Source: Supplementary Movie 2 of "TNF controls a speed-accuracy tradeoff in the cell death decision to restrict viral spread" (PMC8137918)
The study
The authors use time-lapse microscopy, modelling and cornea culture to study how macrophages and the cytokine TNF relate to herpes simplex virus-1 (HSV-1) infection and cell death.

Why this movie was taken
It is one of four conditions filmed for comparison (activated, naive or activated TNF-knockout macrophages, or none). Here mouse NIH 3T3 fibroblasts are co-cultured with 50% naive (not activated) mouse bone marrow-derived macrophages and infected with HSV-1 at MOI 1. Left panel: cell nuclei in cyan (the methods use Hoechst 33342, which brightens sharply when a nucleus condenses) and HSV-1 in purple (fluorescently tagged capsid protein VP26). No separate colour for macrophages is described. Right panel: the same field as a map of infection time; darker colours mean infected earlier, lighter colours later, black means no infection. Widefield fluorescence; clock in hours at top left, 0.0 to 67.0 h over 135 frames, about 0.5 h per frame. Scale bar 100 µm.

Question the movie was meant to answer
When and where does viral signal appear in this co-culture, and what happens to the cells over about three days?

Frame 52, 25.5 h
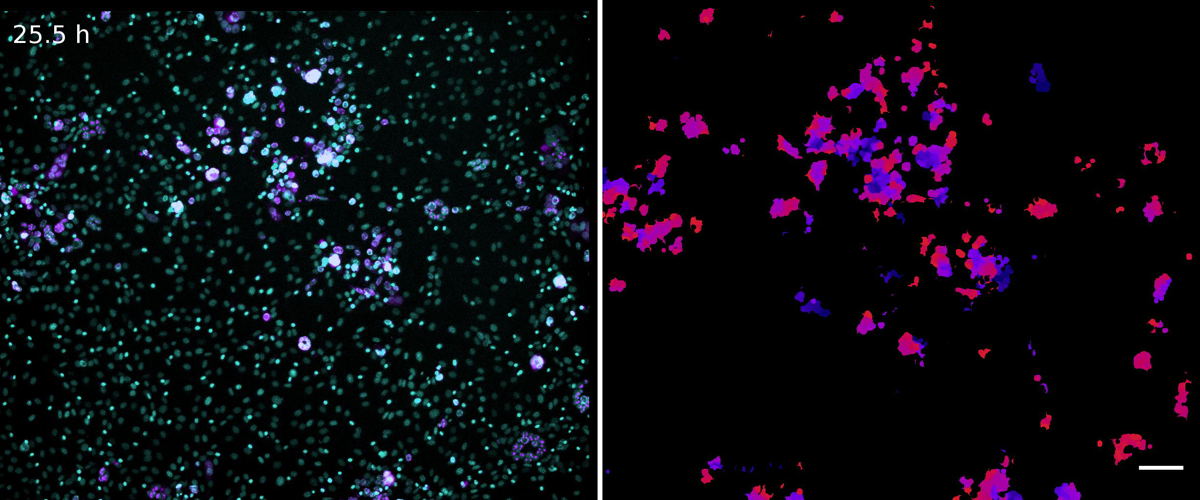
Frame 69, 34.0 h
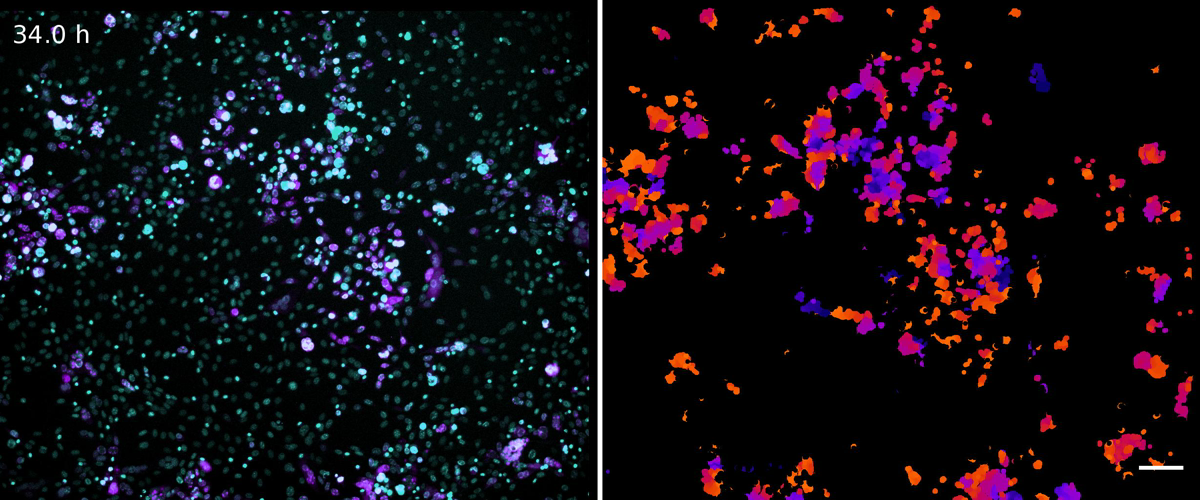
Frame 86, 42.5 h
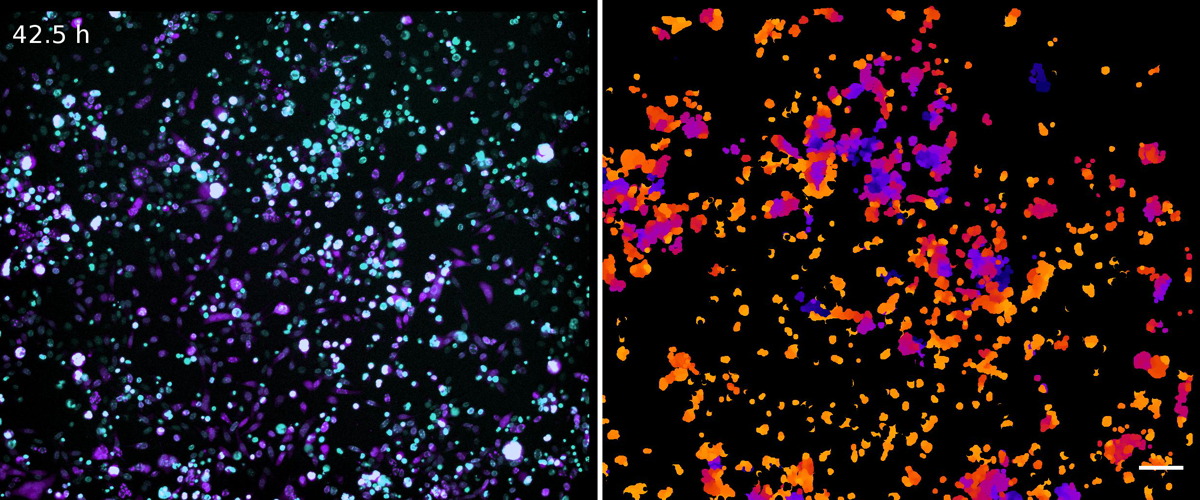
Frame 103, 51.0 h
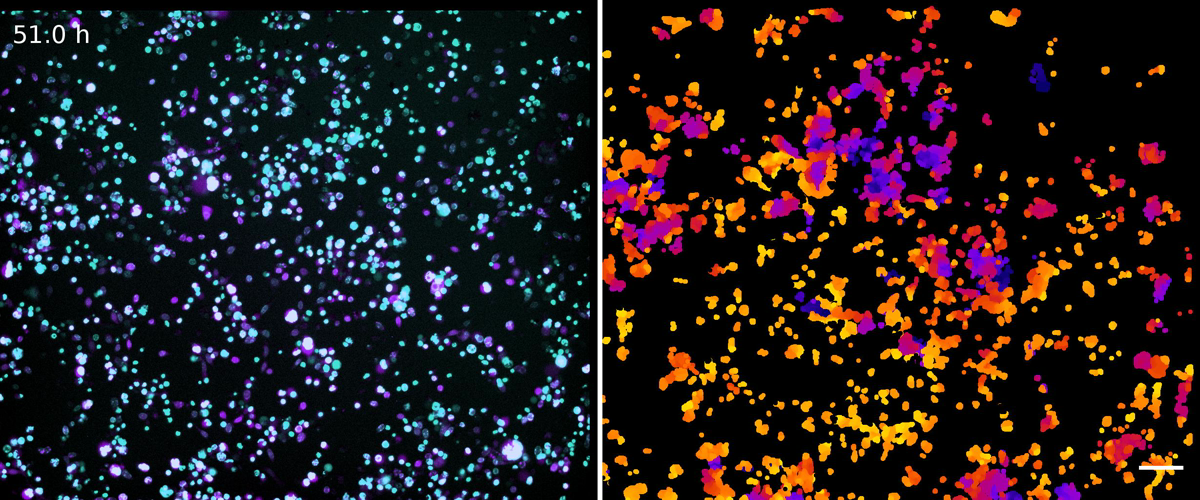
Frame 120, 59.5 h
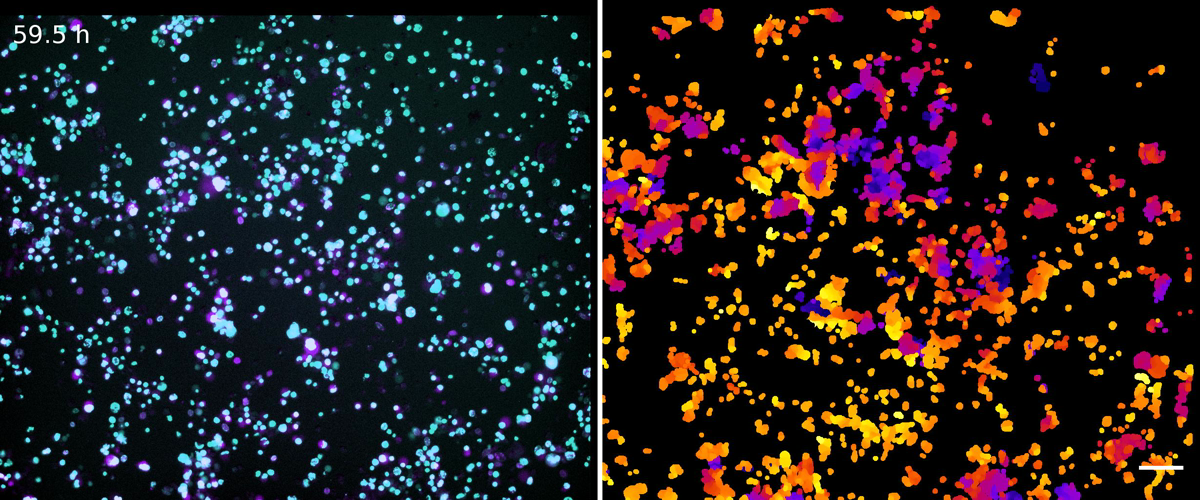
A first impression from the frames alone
Collapsed syncytium-like masses rupture after very different delays, and the masses contacted by macrophage-type nuclei rupture sooner. Seen: the upper-focus masses condensed by about 21.5 and 24.5 h, gained small bright nuclei at their edges by 25 h, and lost most VP26 by 25.5 h. The collapsed ring beside the central focus condensed at 30-30.5 h and lost VP26 by 33.5 h. The lower-right cluster was compact by 34.5 h, showed no obvious macrophage gathering, and did not lose VP26 until 51.5-52 h, about 17 h later. Collapse and loss of soluble capsid signal are therefore separable steps. Inference: macrophage contact may hasten membrane failure, which would release virus sooner. Cluster size, infection age or chance could also explain the spread, and macrophages may instead be drawn to masses already failing. The sample is only a few masses.

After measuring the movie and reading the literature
Collapsed infected cell clumps leak at varied times
Clumps of herpes-infected cells collapse and then lose their viral protein signal, often abruptly, after very different delays (16 of 23 tracked clumps, 3.5 to 31 hours), and whether a touching macrophage hastens this could not be tested properly.

The tests that would decide the reader's interpretation cannot be run here: the macrophage dye channel is not in the movie, there is no membrane-death dye, and each condition has one field. My substitute for contact failed its positive control, scoring 0 and 1 at masses with visible edge nuclei. So the observation stands and the cause does not.

Observation. HSV-1-positive nuclei gather into clusters that contract into bright compact masses. Two upper masses lost VP26 near 25-25.5 h, the ring beside the central focus near 33.5 h, and the lower-right mass held its signal about 17 h, to about 52 h. After duplicates were removed, 16 of 23 masses in this movie lost VP26 while keeping Hoechst, 3.5 to 31 h after collapse; 7 were censored, some after more than 38 h. In one mass the change took one frame while infected neighbours kept their signal, so bleaching or drift cannot explain it. That VP26 loss marks membrane failure is inference, supported by the paper's traces. Collapse with later loss recurs in all three other culture movies.

Contact. Most measurements oppose it. Early contact did not predict delay (log-rank p=0.60); in masses formed at 30-45 h more contact went with longer delay (rho 0.66). One mass without a clearly attached small nucleus lost VP26 after about 5 h, and the slow lower-right mass carried one for 12 h. Slightly more small nuclei just before loss (p=0.046) is the only support, and the macrophage-free movie shows a like trend (p=0.067).

Culture level. Loss within 12 h occurred in 8 of 23 masses with naive, 5 of 12 with activated, 5 of 18 with TNF-knockout and 2 of 31 without macrophages; all three differ from none by log-rank. But among larger masses naive no longer differs (p=0.079; 0.75 for early ones) and TNF-knockout is marginal or absent (0.047; 0.64); only activated holds. The macrophage-free well also has about twice the fibroblasts. A general macrophage effect is therefore suggestive only.

Source and literature. The paper reports TNF-hastened death of single infected cells; Figures 1-5, the searched text and the three supplied supplements do not describe these masses. Delayed syncytium rupture is known for SARS-CoV-2 spike fusion. My limited searches found no HSV-1 timing of this kind. What remains new is a descriptive interval. Replicate wells with the tracker channel, Sytox and matched fibroblast numbers would settle it.

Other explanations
1. Mass make-up: the naive and TNF-KO differences from the macrophage-free field vanish or weaken when small masses are dropped, so small masses, possibly single cells or macrophage clumps, may drive them (30%). 2. Fibroblast density: total cell number is fixed, so the macrophage-free well has about twice the fibroblasts (25%). 3. One field per condition, masses not independent (20%). 4. A soluble macrophage product: would act without contact; untested (25%). 5. Macrophages drawn to masses already failing: not separable; no clear arrival in aligned counts for the naive movie, a rise after loss in the activated one (1.5-2.5 to 3.3). 6. Size or age: size rho 0.01, p=0.96; later-formed masses lasted longer (rho 0.47, p=0.037, looser event set), while small bright nuclei fell from 542 to 234: confounded. 7. Bleaching, drift, focus: excluded for the named masses, since neighbours keep VP26. Percentages for 1-4 are for the culture-level difference.

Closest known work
PMC8384103 (opened) is nearest for the event: SARS-CoV-2 spike/ACE2 syncytia grow and later rupture, with caspase-9/GSDME pyroptosis and LDH release. Same: delayed lytic death of fused cells. Different: no HSV-1, no macrophages, no collapse-to-loss interval. PMC8137918 (source, opened): same movies; TNF speeds single infected-cell death; it times infection to death, not collapse to VP26 loss. Left as new: the spread of collapse-to-loss delays in HSV-1 masses (16 of 23 here). PMC4558497 and PMC3131258 (abstracts only): HIV syncytia die by apoptosis; a fusogenic HSV-1 forms syncytia. Condensation followed by secondary necrosis is established knowledge.

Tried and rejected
First small-nucleus detector found 865 dots in the macrophage-free and 947 in the naive movie: useless. A size-filtered count separates them (91 vs 542) but was not used at mass edges. Relaxed versions separate poorly (676 vs 1153; 610 vs 1079) and miss visible contacts. Hoechst persistence as a sign of dismantling: medians 0.65 naive, 0.48 activated, 0.97 TNF-KO, 0.35 none; no consistent direction. Nine threshold settings gave the same sign vs none, but TNF-KO vs none was p=0.19 at one; in masses formed before 30 h under the looser event rule TNF-KO p=0.14. Duplicate tracks removed: one in naive, one in none. Tracking loss and detachment censored; censoring is heavy in the activated movie (6 of 12) and could be related to death.

